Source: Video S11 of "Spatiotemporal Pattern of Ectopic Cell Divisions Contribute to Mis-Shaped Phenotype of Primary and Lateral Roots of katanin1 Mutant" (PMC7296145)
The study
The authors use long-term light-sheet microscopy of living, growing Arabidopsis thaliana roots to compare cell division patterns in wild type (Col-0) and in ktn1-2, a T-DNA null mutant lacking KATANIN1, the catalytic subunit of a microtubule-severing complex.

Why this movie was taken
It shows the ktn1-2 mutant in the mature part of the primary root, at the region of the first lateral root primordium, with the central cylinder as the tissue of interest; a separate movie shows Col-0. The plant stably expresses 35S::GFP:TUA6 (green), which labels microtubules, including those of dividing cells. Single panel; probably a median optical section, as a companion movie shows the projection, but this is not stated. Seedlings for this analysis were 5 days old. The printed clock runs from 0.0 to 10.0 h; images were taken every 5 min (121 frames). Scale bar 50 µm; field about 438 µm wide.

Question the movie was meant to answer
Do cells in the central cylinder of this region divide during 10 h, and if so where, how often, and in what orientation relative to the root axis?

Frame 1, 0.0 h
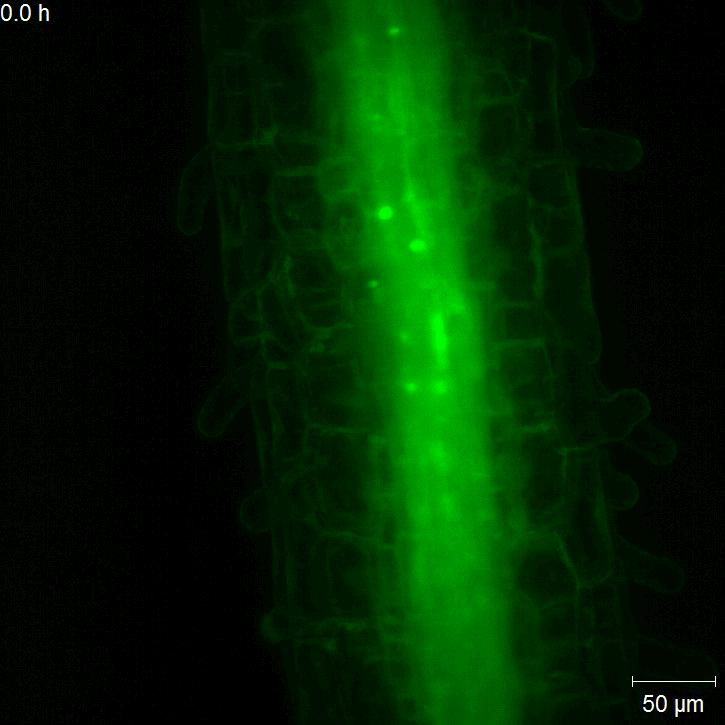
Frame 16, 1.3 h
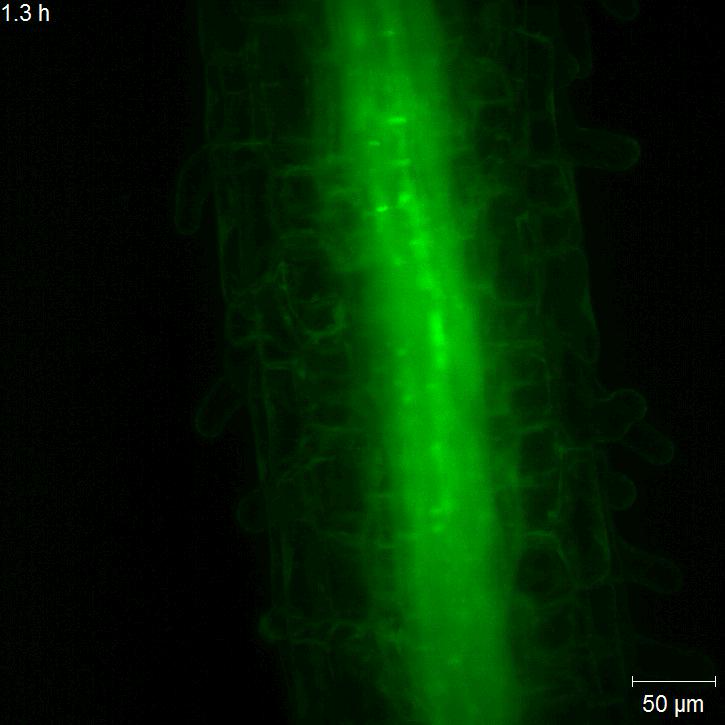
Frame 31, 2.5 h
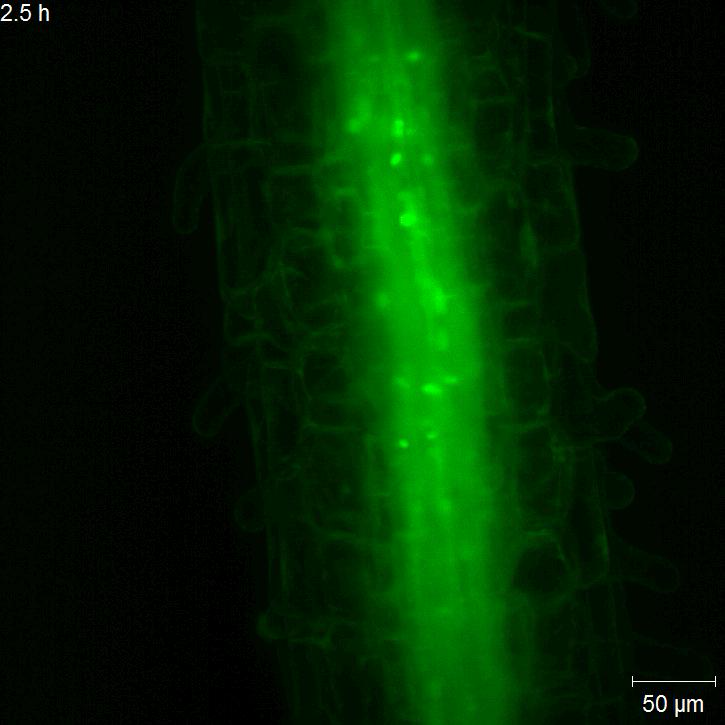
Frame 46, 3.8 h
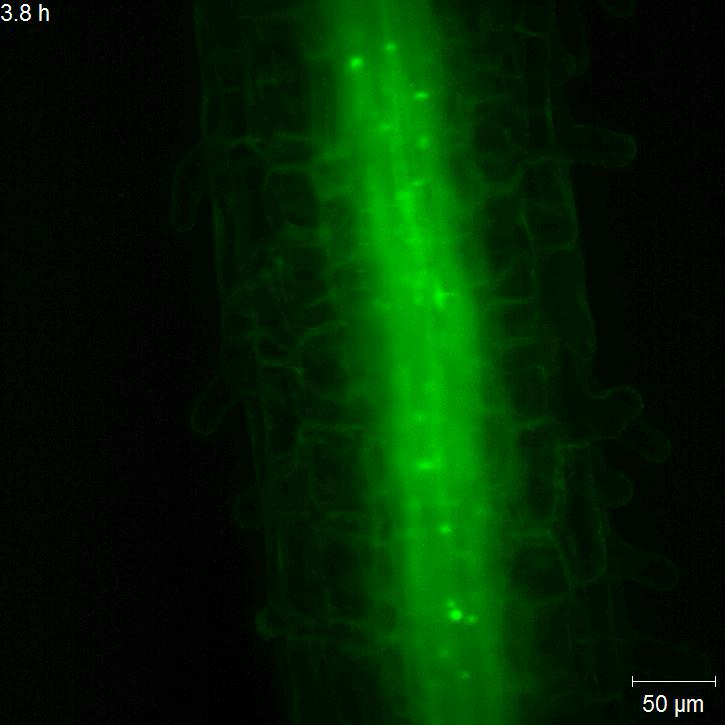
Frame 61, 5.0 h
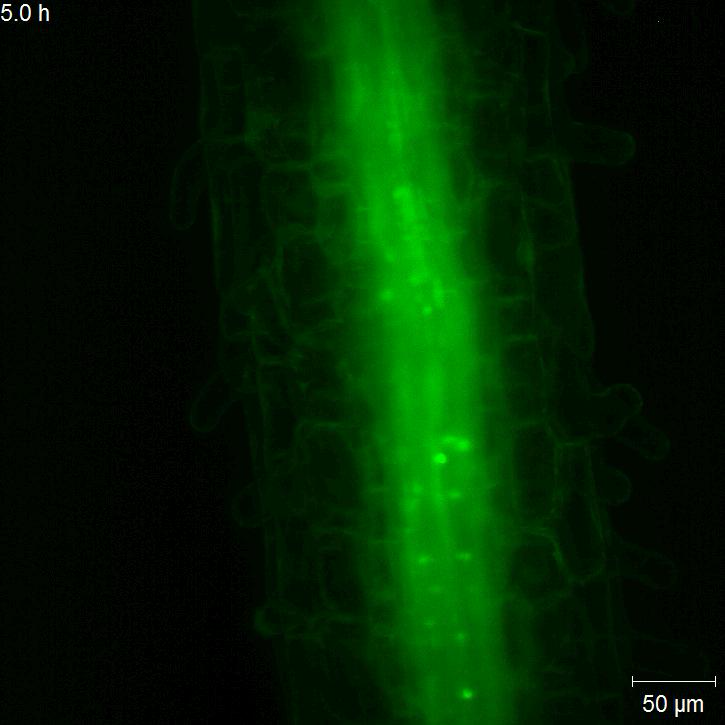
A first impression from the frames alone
Phragmoplast edges keep a steady pace over plates up to about 100 µm long without KATANIN1. Seen: GFP:TUA6 foci part along the root axis at about 0.5–0.7 µm/min each and reach about 85–105 µm apart with no obvious slowing. Known: KATANIN1 severs microtubules, and ktn1-2 phragmoplasts expand more slowly in petiole epidermis [PMC5443160]. Inference: in long stele cells, lengthwise expansion may depend less on severing, perhaps because turnover at the leading edge is driven by depolymerisation and new nucleation. Each pair is assumed to be one phragmoplast.

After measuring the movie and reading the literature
Cell-dividing machinery keeps pace without KATANIN1
In one filmed mutant root lacking the microtubule-cutting enzyme KATANIN1, most edges of new lengthwise cell walls advance without slowing, at an average speed that could not be told apart from that in one normal root, although the paper's own pair of example cells differ and its text says the mutant is slower.

When a long root cell splits lengthwise, its phragmoplast opens and its two ends travel tens of microns to the end walls. The first reader saw these ends part steadily in a ktn1-2 root. First, the limits: this is one mutant root and one Col-0 root; no volume data or cell-plate marker tests whether each pair is one phragmoplast; and the paper's own two example cells go against equal speed.

The observation holds. The kymograph shows many V-shaped pairs. Of 34 tracks travelling 30 µm or more, 29 do not slow by over 15%; 5 do. Nine curve significantly towards slowing and ten towards speeding up, so the pace is steady on average rather than exact. Mean speed of all 70 tracks is 0.556 µm/min. The two edges agree within 0.10 µm/min in 21 of 22 pairs, and 7 of 22 spans reach 85 µm or more, up to 110.

Steadiness is not special to the mutant. In Col-0, 11 of 15 long tracks do not slow by over 15%, and Figure S7 already prints one nearly straight kymograph per genotype, over 131 and 125 µm. Constant area growth in a narrow cell could give this with or without severing (inference from the BY-2 model). Steadiness therefore cannot show that severing is dispensable.

The useful comparison is speed. The paper calls the mutant significantly slower, and its example cells agree, about 0.66 against 0.52 µm/min. The two 10 h movies do not show this: 9 Col-0 cells average 0.590, 22 mutant cells 0.562 (ratio 0.95, 0.87–1.06). Adjusted for length the difference is -0.013 ± 0.018, and -0.006 ± 0.020 over shared spans with 12 and 9 cells. A 10% slowing would be found with simulated power 0.9, ignoring differences between roots.

In the mutant root longer plates are built faster (rho 0.84, 22 cells), and one arm's early speed predicts the other arm's length (rho 0.58). In Col-0 this is not significant (rho 0.52, p = 0.15, 9 cells). If real, it makes one-cell comparisons risky.

Slower expansion in petiole epidermis (PMC5443160, 20 and 45 cells) is not contradicted. Edge depolymerisation and nucleation as the cause are untested.

Verdict: steady travel is confirmed and already plotted in the paper. Near-equal, length-matched speed in these two roots was not found in print. Independence from KATANIN1 is open, with probability about one in three across plants.

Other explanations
1. Foci belong to different cells. For: crowded origins, lateral offsets of 2–3 µm, one mispaired case of 22. Against: common origins, edges matching in 21 of 22 pairs, opening disc or ring in S13 and S14. Stripes in S10/S12 agree but cannot prove single cells. Untested in volume. About 0.05 for the set.

2. KATANIN1 loss does slow expansion, hidden here by root-to-root variation or by tracking mainly bright foci. For: paper, S14/S13, petiole data of 20 and 45 cells (PMC5443160), mutant means about 5% lower. Against: length-matched S11/S9. About 0.6 across plants.

3. Steady axial speed is ordinary: once a plate fills a narrow cell, constant area growth gives constant length growth with or without severing. For: same in Col-0; constant-area model in BY-2 (PMC2490694). Untested directly. About 0.7 as cause of steadiness. Then steadiness says nothing about KATANIN1.

4. The speed–length link in the mutant is partly a tracking artefact (distance = speed × tracked time; slow ends of short arms). For: Col-0 cells do not show it significantly (rho 0.52, p = 0.15, n = 9). Against: in ktn1-2 partner-arm early speed predicts arm length (rho 0.58). About 0.25.

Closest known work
PMC7296145 (source, opened in part): nearest; same cells, marker and movies; straight S7D kymograph; opposite statement on speed.
PMC5443160 (opened at passages): nearest outside paper; ktn1-2 petiole epidermis, longer distances at considerably lower rates (20 and 45 cells). Different tissue; no per-edge speed over time in the passages read.
PMC7866812 (opened at passages): fra2 root cells, TEM, plate defects; cites the 2017 delay; no live speed seen.
PMC2490694 (opened at passages): BY-2 constant-area plate growth, actin; no katanin.
PMC4171706 (abstract only): phragmoplast guidance over tens to hundreds of microns.
Left as new: the population, length-matched edge-speed comparison of S11 and S9, and the speed–length link in the ktn1-2 root.

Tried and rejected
Claim that longer plates are faster in BOTH genotypes: withdrawn. Col-0 cells rho 0.52, p = 0.15; partner tests p = 0.09 and 0.053. Kept for the ktn1-2 root only (rho 0.84, 22 cells; 0.84 without the mispaired cell).
Exact constancy of every edge: rejected, 19 of 34 long tracks have significant curvature, in both directions.
S14 as a strong outlier (2.7 residual SD): weakened. My tracker lost its lower arm early (span 99 µm; paper 125), and my S13 span (117) is below the paper's 131, so crop scale may be off by about 12%; its length also lies at or beyond the S11 range. The mutant/Col-0 ratio is unaffected.
Last 2–4 frames in S13 and S14 flatten as edges arrive and were left out of the speed fits.
Focus width, brightness, time and position do not explain speed in ktn1-2. In Col-0, offset from the axis does correlate (rho -0.46, p = 0.02), unexplained.
S9 tracks dim and late were dropped by a manual intensity rule; 39 listed became 25.
Searches on speed and cell size or fusiform cells gave no match.

